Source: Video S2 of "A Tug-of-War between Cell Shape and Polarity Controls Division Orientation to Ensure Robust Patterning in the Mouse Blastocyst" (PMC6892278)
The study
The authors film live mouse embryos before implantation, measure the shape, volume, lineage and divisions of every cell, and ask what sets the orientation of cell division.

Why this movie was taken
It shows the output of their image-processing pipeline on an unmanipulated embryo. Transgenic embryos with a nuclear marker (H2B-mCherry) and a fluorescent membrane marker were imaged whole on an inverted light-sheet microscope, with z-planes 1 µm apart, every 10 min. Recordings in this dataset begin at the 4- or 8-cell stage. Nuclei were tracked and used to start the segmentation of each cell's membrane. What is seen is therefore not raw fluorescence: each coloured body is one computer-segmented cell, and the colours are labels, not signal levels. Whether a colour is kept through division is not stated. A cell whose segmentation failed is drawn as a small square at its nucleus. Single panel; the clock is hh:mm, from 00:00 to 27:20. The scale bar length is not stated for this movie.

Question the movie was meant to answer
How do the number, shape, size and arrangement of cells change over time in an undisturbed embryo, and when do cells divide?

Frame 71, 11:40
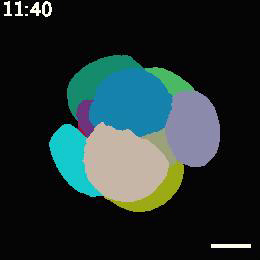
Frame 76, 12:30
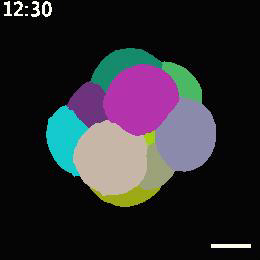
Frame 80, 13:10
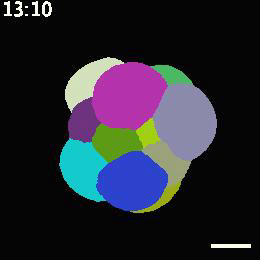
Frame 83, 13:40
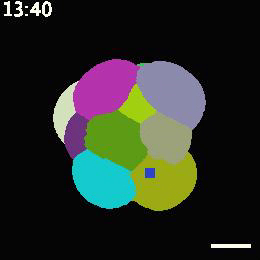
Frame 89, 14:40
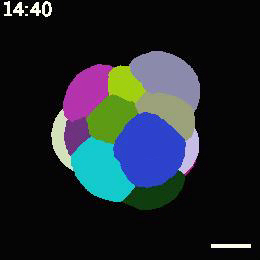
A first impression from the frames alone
Four neighbouring mothers each put their smaller-faced daughter toward a shared region, forming one connected patch of small cells inside a ring of large sisters. Seen: between 11:20 and 13:00 the two flanking mothers and the two front mothers divide, each giving one broad marginal daughter and one small wedge-shaped daughter. By 13:40-15:30 the four small daughters touch in a continuous group, with their four large sisters around it. The group remains connected through 19:30. Inference: the four division axes are not independent. Each seems directed toward a common junction, as if shared contacts, geometry or cortical polarity gave neighbours a similar cue. Shape and apical polarity are known candidate cues, but coordination between neighbouring mothers is a separate question. The small daughters surface as an exposed patch instead of being immediately internal.

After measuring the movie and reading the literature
Small daughters cluster because they face inward
In this one mouse embryo four neighbouring cells each produced a smaller-looking daughter and those four daughters touch one another, but ordinary inward-tilted divisions would give the same picture, so nothing here shows that neighbours coordinate their divisions.

The tests that would settle coordination, 3D division angles compared with randomised angles over several embryos, cannot be run on this movie. It shows one embryo from one side, and four of its eight mothers matter here.

When the embryo goes from eight to sixteen cells, most cells split into an outer daughter that keeps the polar cap and a smaller daughter set deeper. The first reader saw four neighbours do this, saw the small daughters touch, and asked whether the neighbours coordinated.

The smaller face is real: 4 of 4 pairs, in 32 of 32 well-segmented frames. Two of the four pairings are inferred, because several labels changed together. The four small cells are connected in 40 of 40 frames at my main contact setting, but only 21 of 40 at a stricter one and as few as 5 of 40 at the strictest. Some contacts are short.

Other parts fail. The large sisters form a connected set in 0 of 32 frames, so there is no ring. The mothers had no common junction; navy and magenta did not touch. Between 13:20 and 14:30 one large daughter was missing or undersized, which enlarged its sister's visible face.

Is coordination needed? Swapping sisters in the same contact map leaves the four connected in 6-9 of 16 choices, and the real choice has no consistent excess of contacts. Division vectors point about as well to the embryo centre as to the proposed junction, which nearly coincide here; the tan cell, one of four, does favour the junction. In a simple model, cells dividing independently give connected small daughters in 87% of runs for radial axes, 77% for a 60-degree tilt and 39-50% for tangential ones. So contact alone shows neither coordination nor inward tilt.

Published work fits the ordinary reading. Watanabe and colleagues found that even the most asymmetric divisions leave some surface exposed, after which cells move (PMC4034423). The source paper assigns the axis to each cell's apical domain, and isolated 8-cell blastomeres mostly divide asymmetrically without neighbours. Against a strictly radial picture, an earlier study found spindle orientation essentially random with no predetermined pattern (PMC2781390). The source paper asks about spatial coordination and proposes neighbour effects at the next division, but I found no analysis of small-daughter contacts at 8-16.

Seen: four small-faced daughters in contact. Untested: why. My reading, at about 85%, is that independent, inward-tilted divisions suffice. Coordination is not excluded but has no support here.

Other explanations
1. Coordinated axes aimed at a shared junction. For: 4 of 4 vectors lie within about 53 deg of the blue/tan junction; tan fits closely. Against: centre and junction nearly coincide; no four-mother contact; no consistent excess over label swap; reproduced by independent divisions. About 5%.

2. Sorting or neighbour spreading after division. For: lime grows from 58 px (76) to 1063 (86), then is squeezed. Against: the set is already connected at frame 79, when the last of the four divides, at the main setting; under stricter settings 79-80 are not connected, which favours this rival. About 5% as sole cause, likely contributor.

3. Viewpoint, selection and segmentation. For: set chosen by eye, blue fails in 5 frames and is partial in 3, two pairings inferred, contact depends on threshold. Against: present in well-segmented frames 79-80 and 89-118 at main settings. About 5% as whole explanation.

4. Cell-shape (Hertwig) cue. Against: 8-cell division planes not different from random relative to shape, p=0.56, n=56. Under 3%.

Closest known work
Nearest: PMC4034423 (Watanabe et al. 2014; passages opened), six segmented embryos. Same: the less-exposed daughter of 8-16 divisions stays partly on the surface, exposure is continuous, cells then move, perhaps by passive jostling. Differs: in the passages read, no test of contacts among small daughters.

PMC2781390 (2009; passages opened): all eight spindles per embryo, no predetermined pattern, orientation essentially random, modulated by rounding up. Differs: no neighbour correlation in the passages read.

PMC6892278 (source, opened): apical domain guides 8-16 axes; Fig. 7 neighbour effects at 16-32.

PMC5376319 (abstract only): asymmetric division in isolated 8-cell blastomeres. PMC7864451 (abstract only): simulated blastomere packing.

Left as new: only the description that in this one embryo four small-faced daughters touch. It is the expected result of known behaviour, and no excess over chance is shown.

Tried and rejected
- Ring of large sisters: 0 of 32 frames at any of 12 settings.
- Junction common to four mothers: 0 of 2 frames.
- Excess clustering by label swap: not consistent; low power with four pairs.
- Junction versus embryo centre: not separable in projection.
- Connection is sensitive to contact threshold: 5 to 40 of 40 frames over the settings.
- Simulation uses simple spheres and chosen parameters; it responds to axis direction (87% to 39-50%) but is illustrative.
- Repeat in other movies: none suitable.
- 3D axes, volumes, polarity and embryo-to-embryo repetition: cannot be tested here.
- A check only tested imports; a check was too bright for labels.

